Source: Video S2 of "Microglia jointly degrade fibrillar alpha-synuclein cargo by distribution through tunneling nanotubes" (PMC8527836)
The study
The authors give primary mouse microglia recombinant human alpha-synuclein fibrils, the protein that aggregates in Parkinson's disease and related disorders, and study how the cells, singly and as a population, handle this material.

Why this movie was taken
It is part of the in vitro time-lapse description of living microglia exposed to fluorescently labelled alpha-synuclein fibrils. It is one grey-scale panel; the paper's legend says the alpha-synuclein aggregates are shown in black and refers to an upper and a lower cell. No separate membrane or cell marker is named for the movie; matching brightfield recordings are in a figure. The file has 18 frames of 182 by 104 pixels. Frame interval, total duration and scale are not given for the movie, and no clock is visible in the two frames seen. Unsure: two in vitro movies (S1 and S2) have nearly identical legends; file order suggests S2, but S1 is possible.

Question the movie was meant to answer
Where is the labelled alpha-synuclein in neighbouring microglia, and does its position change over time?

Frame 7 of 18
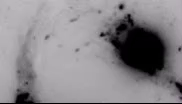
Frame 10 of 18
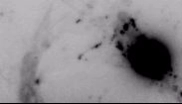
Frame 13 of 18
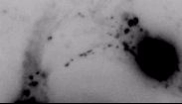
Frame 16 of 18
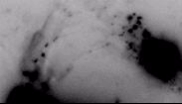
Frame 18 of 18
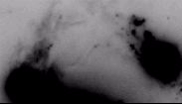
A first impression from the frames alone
Both cells change behaviour together when a thread appears to link them. Seen: the bridge cargo's leading end wavers or draws back toward the upper cell up to about frame 11, then heads toward the lower cell. Within one or two frames of that switch, a faint thread reaches a punctum at the lower cell's flank (12), the upper soma stops crawling relative to the field, and large clumps re-enter the lower cell's visible process (12-14). Inference: contact may trigger a switch from migration to cargo exchange in both cells. The notes describe these events separately, not as one transition. Caveat: several objects are blurred in frame 11 and sharp in frame 12, so a focus change could make part of the coincidence, and this is a single event.

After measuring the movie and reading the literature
Linked microglia change together, but contact came earlier
In the one pair of microglia available, one cell stopped moving at about the time its neighbour's protein-filled body surged closer and cargo moved across a bridge, but image drift sharpened the switch and a thin thread on the same track had already appeared three frames before the supposed contact.

This is one event in one pair of cells. Without a membrane marker, a z-stack or a second first-contact event, attachment and cause cannot be tested, and none of the three other movies opened offers the comparison.

Two microglia loaded with labelled alpha-synuclein flank a gap crossed by a strand carrying aggregates. The first reader proposed that a thread reaches the lower cell at frame 12 and that both cells then change together.

Part of that change is the field moving. Two small puncta far apart drift down until frame 11 and then reverse together, by about -1.4 and -1.75 px in the next two steps (19, 21). The upper soma's apparent vertical reversal is the same shift (step correlation 0.86; 21). I cannot say whether the stage or the crop moved.

With drift removed, a real change remains. The upper soma moves 1.89 px per frame up to frame 11 and 0.15 afterwards, with the best break at frame 11-12 (39). That test has ten steps and the split was chosen after the fact. Dark material re-enters the lower cell's visible process: its corrected front rises from 80.0 to 71.8 to 56.4 over frames 12-14 (40). Figure S1H agrees: the lower cell's loaded body is higher at 2:20 than at 1:20 (15). Its turning point lies outside the crop, so its timing is loose. The cargo wavers, advances at 11-13, pauses and nears the flank by 16 (39); bead identities at 10-12 are uncertain.

The trigger is the weak link. On the drift-corrected frame-12 track, a line at frame 9 exceeds all 121 parallel control tracks (40), and a blob sits at the lower cell's flank by frames 10-11 (22). Brightfield at 0:00, matched by eye to frame 6, already shows thin filaments reaching toward the upper cell (14). So frame 12 is probably not first contact. Against this, the line is not detected at frames 8, 10 or 11 (40). It may have been intermittent, out of focus or detached, and frame 12 could be a re-contact. The soma edge is equally sharp at frames 10-12 (22), so no global focus step was detected; local z-movement remains possible.

The paper reports transfer along thin connections in about 3 min (17) but, in the passages read, no coordinated switch (4, 37). The nearest opened precedent is colliding hemocytes, which change motion and actin flow synchronously (38), by lamella collision and without cargo. What is left as new is the co-timing in this pair.

My judgement: a real but loosely timed coincidence in 1 of 1 pair, probably linked before frame 12 and sharpened by drift. First contact as the switch is not supported. Brightfield with a membrane marker, aligned over many pairs, would settle it.

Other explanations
1. Contact, or re-contact, at f12 switches both cells (10-15%). For: timing; thread strong at f12 and undetected at f10-11 (40). Against: same-track line at f9 (40), filaments across the gap at 0:00 (14), lower turning point out of view, n = 1. Needs a membrane marker and many pairs; cannot be run.

2. Mechanical coupling, as in contact inhibition of locomotion (about 10%). For: known synchronous motility changes in colliding cells (38). Against: no tension readout; the lower cell approaches rather than being repelled.

3. All artefact of drift and focus (about 10%). For: the y reversal is drift (21); some objects are blurred at f11 and sharp at f12, and the thread's absence at f10-11 may be focus. Against: the stall and the re-entry survive correction (39, 40); the soma edge gradient is flat at f10-12 (17.3, 17.1, 17.8; 22), so no global focus step was detected, though local z-movement is not excluded.

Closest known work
Nearest for the behaviour: PMC4398973 (opened, 38). Colliding Drosophila hemocytes change motility and actin flow synchronously through an inter-cellular actin clutch. Same: coordinated change in two phagocytes around contact. Differs: lamella collision and repulsion, no thin thread, no cargo, many aligned collisions.

PMC8527836 (opened, source): same movie and same cargo transfer; no coordinated two-cell switch in the passages read.

PMC12002979 (opened, 36): protocol noting that microglia are motile, that nanotubes form and break during acquisition, and need z-planes to identify; neuron-microglia pairs.

PMC4509518, PMC5988567, PMC10195781 (search abstracts only, not opened; 24, 34): contact inhibition of locomotion; neuron-microglia nanotube transfer.

Left as new: only the co-timing of a soma stall, cargo advance and neighbour surge in one thread-linked microglial pair, with cause untested.

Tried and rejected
Soma centroid (1): truncated by the right image border; replaced by registration (21). Puncta A and B as fiducials: move independently or are lost (19). Regional phase correlation: agrees in y at f11-13 but unstable late (19). Straight-line ridge scan: picks up cargo itself after f12 (20). Path contrast (26) rated f9 weakly; the control-matched version (40) was run because it was the missing test, and its f13-16 values include cargo, so only f8-12 are read as thread. Against my reading: no detection at f8, f10, f11 (40). Focus proxy: flat soma edge (22), blind to local z-movement. Fig S1H positions read by eye only. Video S1 control failed once (30), rerun (31). Frames 1-5 are heavily compressed and drift before f8 was not measured, so the early downward exit of the lower clumps is not drift-corrected.

